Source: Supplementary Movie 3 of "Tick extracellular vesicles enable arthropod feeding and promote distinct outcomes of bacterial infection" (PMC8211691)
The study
The authors collect extracellular vesicles released by cultured tick cells and tick salivary glands, characterise them, and test what they do in tick feeding, in mouse skin immunity and in bacterial infection.

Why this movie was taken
It is part of the basic description of vesicles from three tick cell lines. The sample is from DAE100, an embryo-derived cell line of the tick Dermacentor andersoni; no infection or gene silencing is mentioned for it. Vesicles were purified from vesicle-depleted culture medium by stepwise centrifugation, a 0.22 µm filter and ultracentrifugation, then resuspended in PBS. No cells are filmed. This is a nanoparticle tracking recording (NanoSight LM10 or NS300; which one is not stated for this movie). In general, this method records laser light scattered by particles in liquid and estimates their size from their random motion. No fluorescent label is mentioned for this sample. Single greyscale panel, 640 by 480 pixels, 240 frames; no clock or scale bar is printed, and the frame interval is not given.

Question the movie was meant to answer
What particles are present in the preparation, how many are there, and what is their size distribution?

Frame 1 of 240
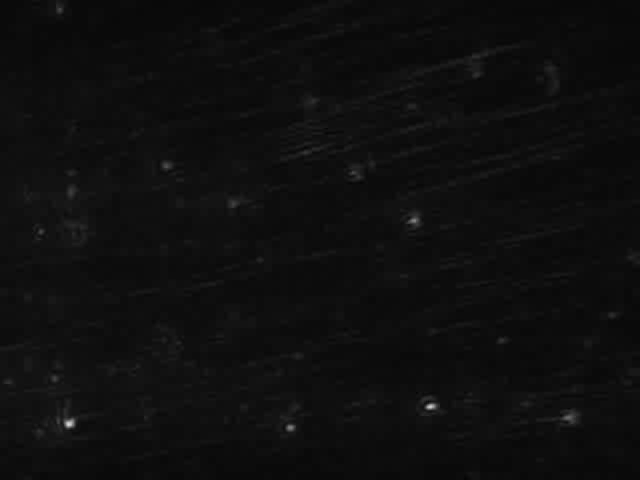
The particles in this preparation are probably mostly extracellular vesicles that DAE100 tick cells shed into their medium: lipid-bilayer sacs enclosing cytosol, with membrane proteins and often RNA. In other animal cells, such vesicles arise as exosomes, when multivesicular endosomes fuse with the plasma membrane, or as microvesicles that bud directly from the cell surface. In a feeding tick, salivary vesicles could carry such cargo into host skin. Here they are cut off from any cell, suspended in PBS, and have no metabolic drive. Water molecules jostle them, and smaller vesicles should diffuse faster, so the recording can turn their wandering into a size distribution.

At this first moment the vesicles are sparse and dispersed, with roughly twenty distinct scatterers, a few bright and many faint, and no large mass of clumped material. The brightest may be larger vesicles or small aggregates, since scattering rises steeply with size, but depth also matters: the ringed and hazy spots are probably particles out of focus. The long oblique streaks look like stray laser light, not vesicles. One frame shows no motion, so size remains open, and scattering alone cannot separate vesicles from protein aggregates or lipoproteins of similar size. The filter should have removed most larger debris.

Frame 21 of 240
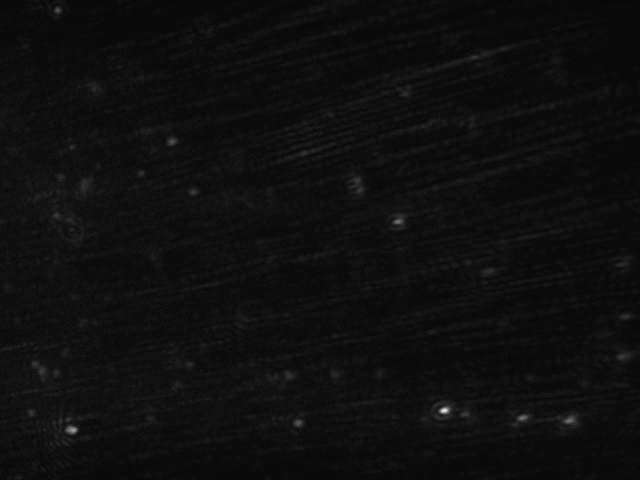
The vesicles are now visibly diffusing: water molecules push each one along its own path, and nothing here suggests the particles propel themselves. A bright scatterer near the lower edge jitters back and forth with a small net shift to the right, the bright central one moves the opposite way, and a fainter one in the left half wanders steadily upward. With directions this mixed, bulk flow is not dominant, as sizing from random motion requires. I see no vesicles fusing or clumping.

The brightest particle, near the lower left corner, already flickers from one frame to the next: it saturates the detector in about a third of the frames and is a dim, lobed spot in others, while hardly travelling. An irregular particle turning over could do this, as could uneven laser light.

The vesicles also diffuse in depth. A new scatterer sharpens between two bright ones near the lower edge, another in the left half fades as a neighbour appears, and the one at the upper edge dims and recovers. The central scatterer does the same within a few frames, so brightness is a poorer guide to vesicle size than my first note implied. More faint particles are visible now, but compression smoothed the first frame, so this probably isn't a real rise in number.

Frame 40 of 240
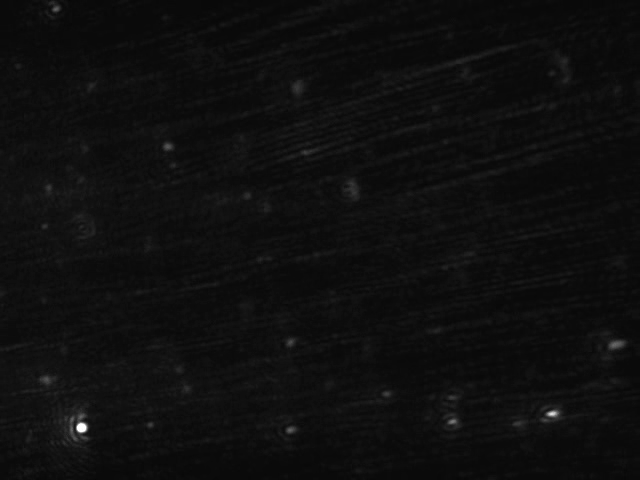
The vesicles are still only diffusing, and their exchange with layers of liquid above and below now changes which ones can be tracked. The bright central scatterer dims, recovers briefly midway, then fades and is lost by the end, while another brightens near the right edge. The first probably drifted out of the illuminated, focused layer; its brief recovery fits that, and its loss is not evidence of bursting. Near the lower edge, the bright right-of-centre scatterer shifts rightward and down while its far neighbour moves leftward, again arguing against dominant bulk flow. The fainter spot now above the former could be a second particle or its diffraction pattern; I cannot call it splitting.

The scatterer nearest the lower left corner keeps brightening and dimming while moving little sideways. Small depth changes or uneven laser light could explain this, as could a tumbling, irregular aggregate; a vesicle growing and shrinking this way is implausible. Because smaller vesicles diffuse faster and scatter less, they probably give shorter tracks, so sizing needs many particles.

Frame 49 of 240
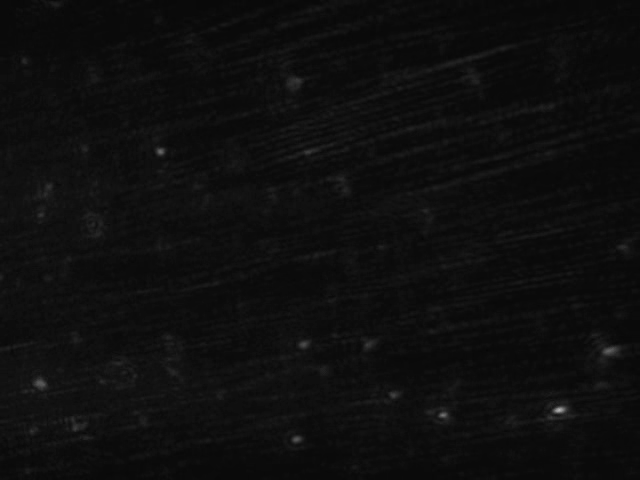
The vesicles are still diffusing passively, but the scatterer nearest the lower left corner now looks more like an irregular particle turning over. It falls from very bright to almost nothing, flashes back within a frame, then fades again, with little sideways movement. Random motion should be about as small in depth as it is sideways, so the depth changes I suggested earlier now seem less likely. Its neighbours do not blink with it, which argues against the whole laser flickering. A tumbling aggregate or non-spherical vesicle is probable, though fine interference structure in the beam could do the same.

Just above it, one spot becomes two and then looks nearly single again. Two separate particles passing close together would explain this; it is not evidence of vesicle fission or fusion.

Elsewhere, tracked particles still drift in different directions, one appears in the lower centre, and one leaves at the upper edge, so the population under observation keeps turning over.

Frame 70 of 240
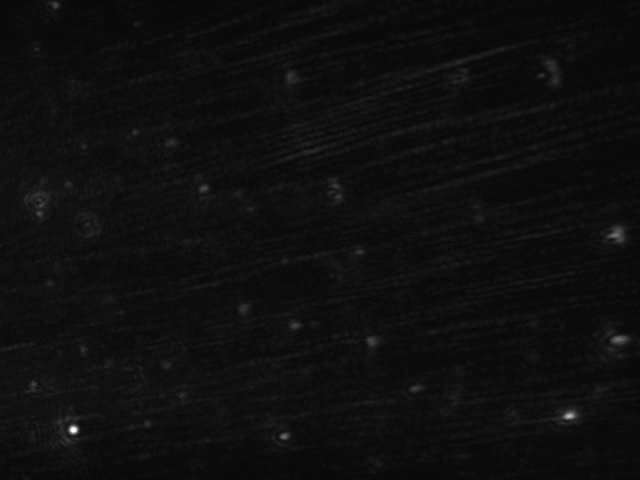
The vesicles are still diffusing passively: along the lower edge the middle scatterer drifts left while the one above and right of it drifts right, so neighbours share no flow. They also keep exchanging through depth. The scatterer left of the bright one near the lower right fades into haze, one at the right edge brightens, and another sharpens in the left half. I see no fusion or breakup.

The scatterer in the lower left corner brightens sharply, dims and flares again many times while barely moving sideways. A large particle diffuses slowly and scatters strongly, so a tumbling aggregate or big vesicle remains plausible. One near the right edge also dims and recovers, but out of step with the corner particle, and the stray-light streaks look steady, so flicker of the whole laser is unlikely. The fringes beside the corner particle keep local interference open as an alternative. Brightness alone cannot size these particles; their displacements must.

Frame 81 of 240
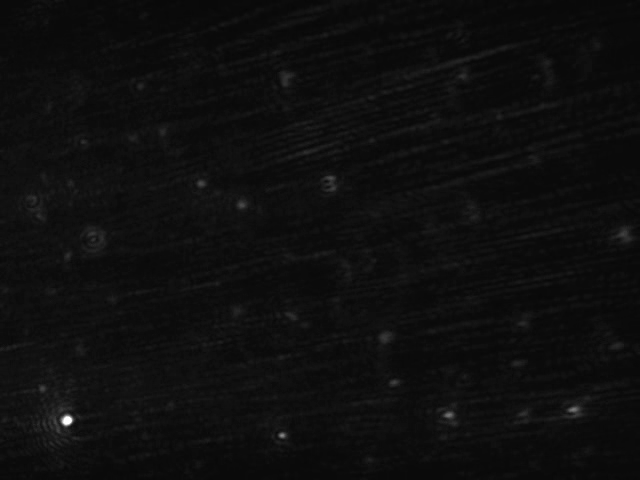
The vesicles are still diffusing passively and passing through the focused layer. In the lower middle, one drifts right while the one just below it drifts left, so there is still no shared flow. A scatterer along the lower edge moves downward and brightens into view, while one near the right edge fades into haze and another is lost at the upper left edge. This is probably exchange through depth, not vesicles forming or bursting. The ringed particle at left sharpens its rings as it drifts; it is probably out of focus, so ring width does not report vesicle size.

The lower left corner scatterer creeps up and left. It dims into an uneven, lobed spot, then flares to a compact one. The right-edge scatterers that dimmed did not recover with it, which weakens a shared laser cause. The lobes fit a tumbling aggregate or two unresolved particles, though local interference could also produce them; they do not show a vesicle splitting.

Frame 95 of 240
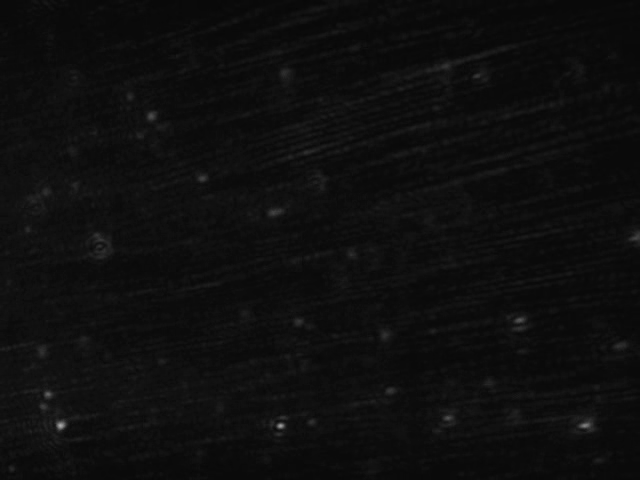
The vesicles are still diffusing independently. In the left half, one runs steadily toward the centre while its close neighbour barely shifts, and the bright lower-right scatterer moves down and outward as the lower-middle one rises. A single straight run can occur by chance, so it does not by itself show that this vesicle is smaller. The tracked set keeps turning over: one scatterer becomes prominent at upper left, the central one fades into faint rings, and another drifts out at the right edge.

The lower left corner particle collapses from a compact flare to a dim, V-shaped spot, regains a compact form, dims again and partly recovers, shifting only slightly. Since the start, its mean squared displacement has grown less than half as fast as is typical of the others, so its hydrodynamic diameter is probably about twice theirs. Slow travel with fast flicker fits a larger, irregular particle turning over, although interference remains possible. The filter doesn't exclude an aggregate, since vesicles can clump during the later ultracentrifugation (PMC6459479) and resuspension.

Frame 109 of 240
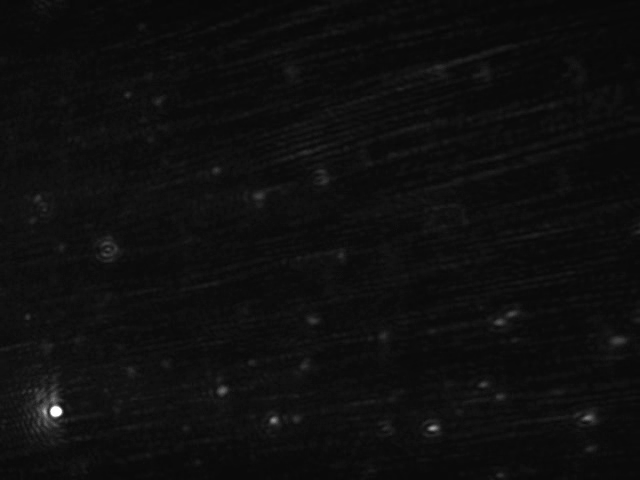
The vesicles are still diffusing passively. In the left half, one moves toward the left while its neighbour moves right, and a lower-middle particle drifts left as it brightens into focus. Another sharpens to its left, while the upper-left and right-edge ones fade, again probably through exchange in depth.

The lower left corner particle creeps steadily upward but now saturates the detector in more than half the frames, dimming between. Fast flicker with slow travel still suggests a tumbling aggregate, large enough to scatter strongly. The fan of fringes beside it tends to strengthen as it brightens, which points to the particle's own scattered light, but the fringes are also strong in some of its dim frames, so they do not settle the cause. The faint neighbours above it approach and are lost in its glare, which does not show fusion.

A bright lower-right scatterer now looks double, and the pair drifts left at similar spacing. It may be two vesicles stuck together, two passing close by, or a diffraction pattern; vesicle fission is not shown.

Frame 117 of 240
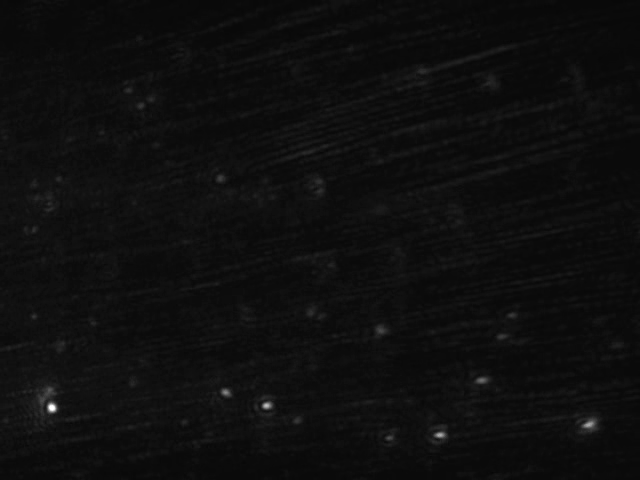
The vesicles are still diffusing passively, and one ambiguous pair now looks like two independent particles. The two spots of the lower-right double move apart, mostly because the lower one shifts down, and their brightness varies separately. That argues against the rigid pair or single diffraction pattern I allowed earlier. Along the lower edge, one particle rises while the next moves down and right, so there is still no shared flow.

The long-lived ringed particle at left fades almost completely within a few frames. Its rings do not clearly widen first, so it probably left the illuminated layer or a bright patch of the beam; bursting is not shown. The right-edge scatterer also fades.

The lower left corner particle collapses to a dim, lobed spot, saturates again within about a frame and then weakens, creeping only slightly up and left. A tumbling aggregate still fits. When its glare drops, a faint spot remains above it, which gives no support for fusion, though this could be its own scattered light.

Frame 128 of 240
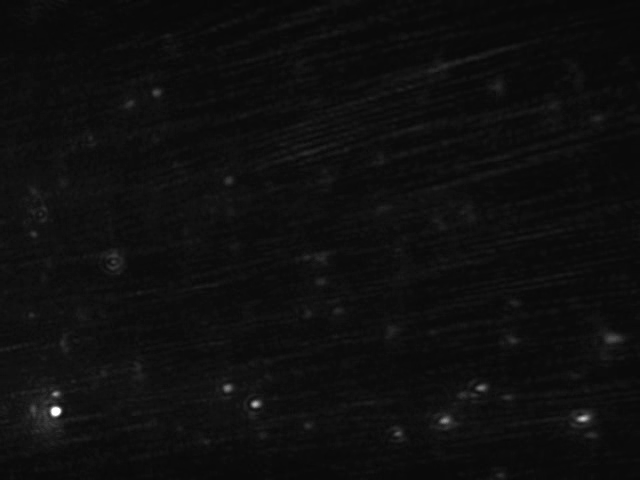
The vesicles are still wandering without shared flow, and the particle in the lower left corner now reverses course, creeping down and right after its upward creep. A reversal fits slow random motion of a large particle better than steady drift. It still flares, dims and flares again, so a tumbling aggregate remains plausible. The spot just above it looks more like a separate particle: it sharpens, and the gap between them widens and then narrows.

At left, the ringed particle that had almost faded away never quite disappears: faint rings persist in the same place and strengthen again over the following frames, with a core brightening at their centre. It is therefore the same particle, which did not burst and only left the well-lit or focused layer for a while.

Of the close pair along the lower edge, one sinks and dims before rising and brightening, while the other moves toward it; they stay separate, with no fusion. Another particle brightens near the right edge while the ringed central one fades, so exchange in depth continues.

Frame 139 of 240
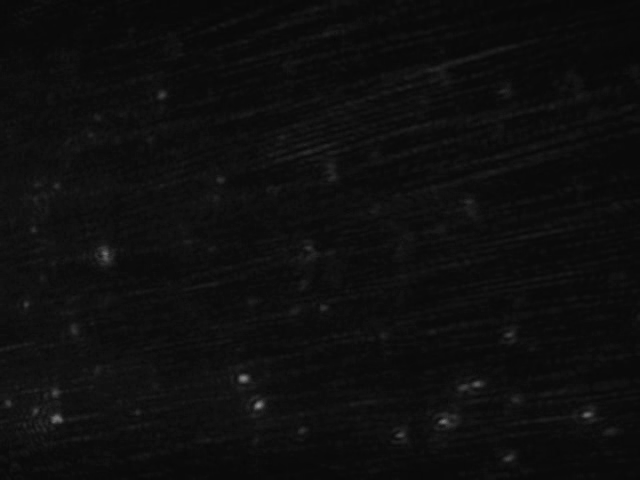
The vesicles are still diffusing passively. Of the close pair along the lower edge, one runs up and right while its partner barely shifts; a particle farther right rises into view from the lower boundary. The ringed one at left drifts up and left as its rings tighten around a brightening core, so it is probably moving toward focus; in the last frame the pattern blurs. The right-edge scatterer flares, then is lost within a few frames, probably leaving the lit layer; bursting is not shown.

The lower left corner particle keeps creeping downward, saturating in most frames with brief dips at uneven spacing. Irregular flicker without a steady rhythm fits tumbling and gives no support to regular travel across fringes in the beam, though it cannot exclude uneven light. The spot above stays almost in place as the gap widens, so it is probably a separate particle rather than the scattered light I allowed earlier. I see no fusion.

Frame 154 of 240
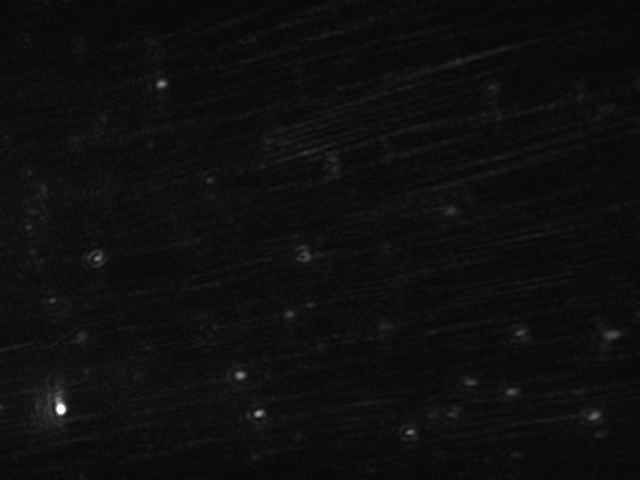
The vesicles are still diffusing passively. The close pair along the lower edge moves apart as the upper one edges up and the other sinks, and a bright neighbour farther right fades to haze. The scatterer at upper left rises and brightens, while one near the right edge appears, vanishes and returns. Exchange in depth or uneven light could explain these; no vesicle visibly bursts.

The lower left corner particle reverses again, creeping upward, as a slow random walker would. It saturates, nearly disappears, flares, dims and saturates again at uneven intervals, out of step with the right-edge scatterer. This again fits tumbling, without excluding interference. The gap to the spot above narrows until glare hides it, so fusion isn't shown.

The ringed particle at left regains crisp rings around a bright core after its one-frame blur, then dims while staying compact. Its light remains gathered in the core, so it is probably still nearer focus than before, and the dimming more likely reflects uneven light than retreat in depth.

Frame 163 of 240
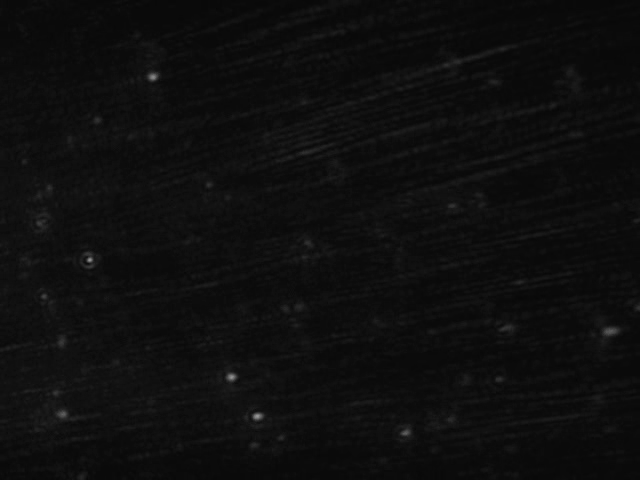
The vesicles are still diffusing, but this interval shows a hint of shared drift. Most that can be followed move left: the upper-left scatterer, the ringed one at left, the upper member of the lower-edge pair and two in the lower right. They travel different distances, while the other pair member and the bright right-edge scatterer barely shift. Chance remains possible, but weak flow probably adds to the random motion, so my repeated "no shared flow" may not hold here. Uncorrected drift would make vesicles seem to diffuse faster and so look too small.

Several lower-right particles fade to haze or vanish while a ringed one appears at far left. The right-edge scatterer stays bright, so this is probably exchange in depth, not bursting.

The lower left corner particle flickers and ends dim, creeping down again. The spot above it re-emerges from the glare and the gap widens, arguing against fusion, although its brightness partly follows the larger particle's.

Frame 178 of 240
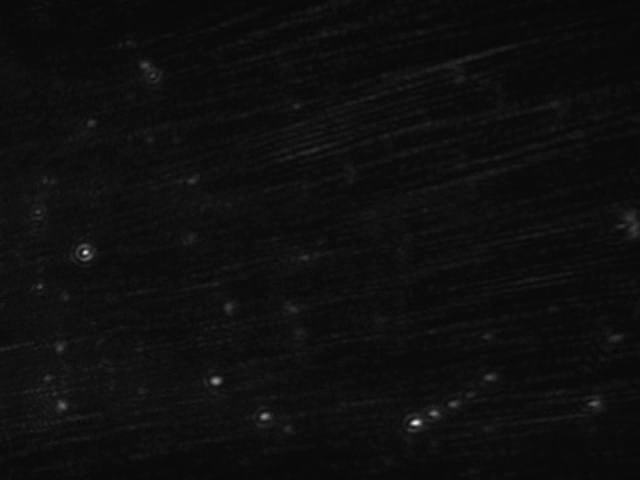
The vesicles are still diffusing passively, and the shared leftward drift I suggested last time is now no clearer than chance. The upper member of the lower-edge pair moves left while its partner ends farther right, the bright lower-right particle goes up and right, and the ringed one at left rises, then falls back. More particles still end left than right, but any flow is weak beside the random motion.

By the end, several spots in the lower right line up like a chain. The outermost was already present and drifts in from the right, and the inner spots appear out of haze and change spacing, so chance alignment is more likely than vesicles strung together.

At upper left, a compact particle fades into a ringed blur that resolves into two spots. Faint haze lay just above it beforehand, so a second particle probably moved into focus; fission is not shown.

The lower left corner particle stays bright for several frames, saturating at the start and end of that spell, then drops to a dim spot that looks double, partly recovers once or twice and creeps upward. Tumbling and interference both remain possible.

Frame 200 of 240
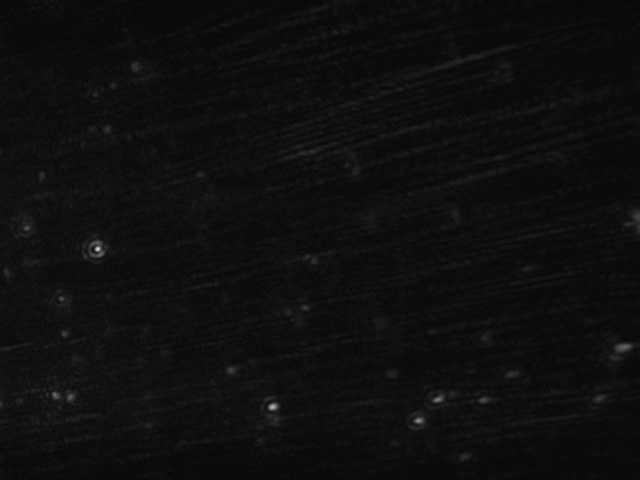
The vesicles are still diffusing, but a weak drift to the right and upward now probably adds to their random motion. Many of those that can be followed end farther right, including the ringed one at left, both members of the lower-edge pair, most of the lower-right particles and a faint one below the ringed particle, and on average they also end higher. The shared shift is a little under half the usual random displacement over the same time; paths still differ, and the compact upper-left spot ends farther left. The steady stray-light streaks argue against a camera shift. With the earlier leftward hint, this suggests that flow comes and goes, so drift must be removed before sizing. In other tracking experiments a strong laser can drive convection (PMC8478152); its cause here is not shown.

The lower-right chain comes apart: its brightest end barely travels, the next particle rises and the outer ones run right. Independent motion supports chance alignment, not vesicles strung together.

The lower left corner particle is dimmer overall, flaring near its start and once midway without saturating, and ends dim. The spot above it descends past its side until they lie side by side. That relative movement strengthens the case for two particles. At upper left, two spots briefly overlap, then haze remains beside one; fusion is not shown.

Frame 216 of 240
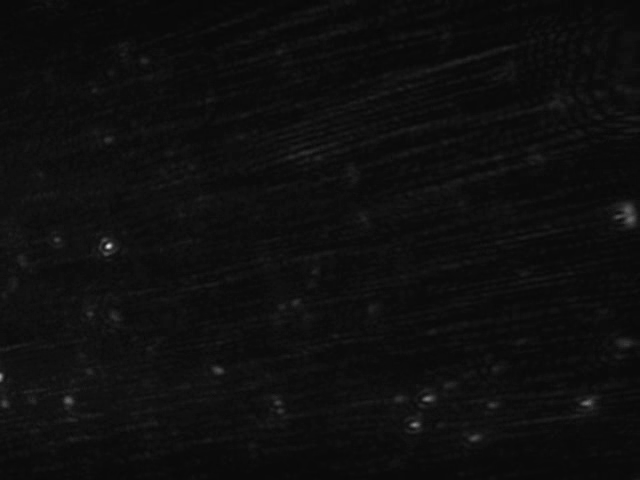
The vesicles are still diffusing passively, and the drift I suggested last time is no longer distinguishable from chance. The ringed particle at left still edges right, but the upper member of the lower-edge pair goes left while its partner goes right and down, so random motion again dominates.

That partner, the bright lower-middle particle, dims abruptly and leaves two faint, stacked spots. Haze already lay just below it, so a second particle or an out-of-focus pattern is more likely than vesicle fission. Others brighten at the left edge and lower right, probably through exchange in depth. Broad curved fringes appear at upper right while a lobed particle moves in from the right edge. The fringes suggest a strong scatterer far out of focus, perhaps outside the view.

The lower left corner particle, now mostly dim, and its neighbour merge into one spot, separate, and persist side by side through a modest flare, so the first overlap was not fusion. One spot remains at the end; the other may be dim or unresolved.

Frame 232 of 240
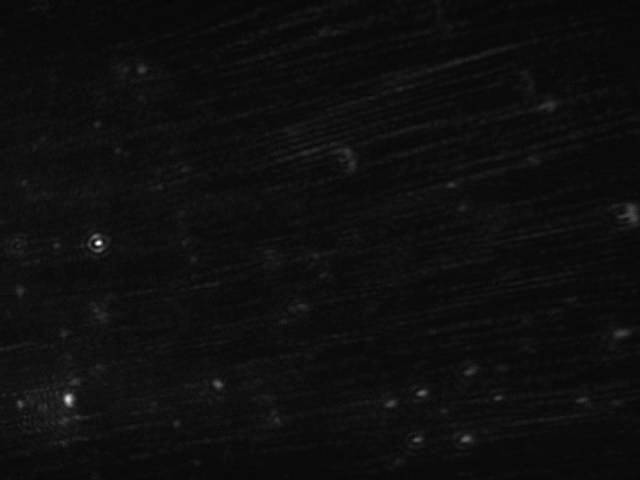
The vesicles are still diffusing passively, and their lower-right cluster loosens without a common direction. One bright particle there sinks away from its upper neighbour while two others shift left. The sinking one dims into an uneven spot before regaining brightness, so a dim phase alone does not mean it burst. The far-right member fades, a bright one at the left edge leaves while another just inside it moves inward, and the stacked spots in the lower middle dissolve into haze. The ringed particle at left moves left, its bright core still prominent within its rings, so it is probably still near focus.

A curved, hook-shaped scatterer sharpens in the upper centre, close to earlier haze. It is probably an out-of-focus particle, though an irregular aggregate is possible; its outline doesn't show vesicle shape.

The lower left corner particle flares briefly near the start and again near the end, with a long dim phase between in which it looks double, and it travels little. Fringes appear beside it while it is dim as well as during the flare. A tumbling aggregate, interference and a close neighbour all remain possible; fission and fusion are not shown.

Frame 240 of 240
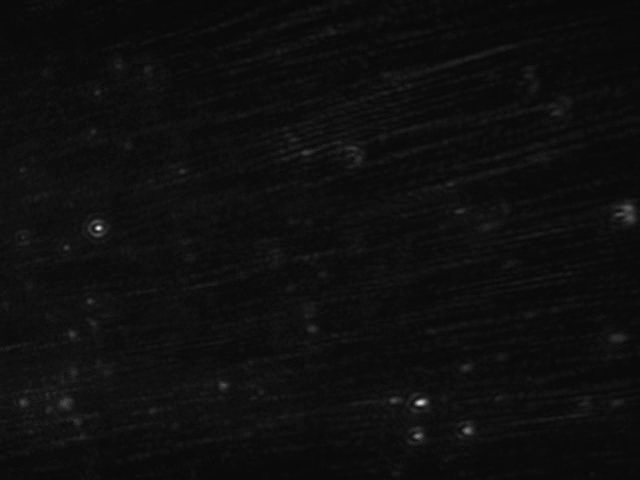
The vesicles are still diffusing passively at the end. In the lower-right group, the brightest particle sinks while the two below it rise, so the loosening I described last time partly reverses, as independent wanderers would do. The ringed particle at left climbs steadily, farther than most. Haze below it condenses into a compact spot while the upper-left spot brightens and then blurs, so exchange in depth continues. The hooked scatterer in the upper centre now looks more like a broken ring, favouring an out-of-focus particle over an irregular aggregate.

The lower left corner particle fades over several frames, nearly vanishes and returns dim, while a faint spot just below persists. That spot is probably another particle; fission isn't shown.

Across the movie, the preparation stays dispersed, with no confirmed fusion or bursting. Its motion is mostly random, as sizing requires, but size and concentration need calibrated tracking, and scattering alone cannot prove that each particle is a vesicle.

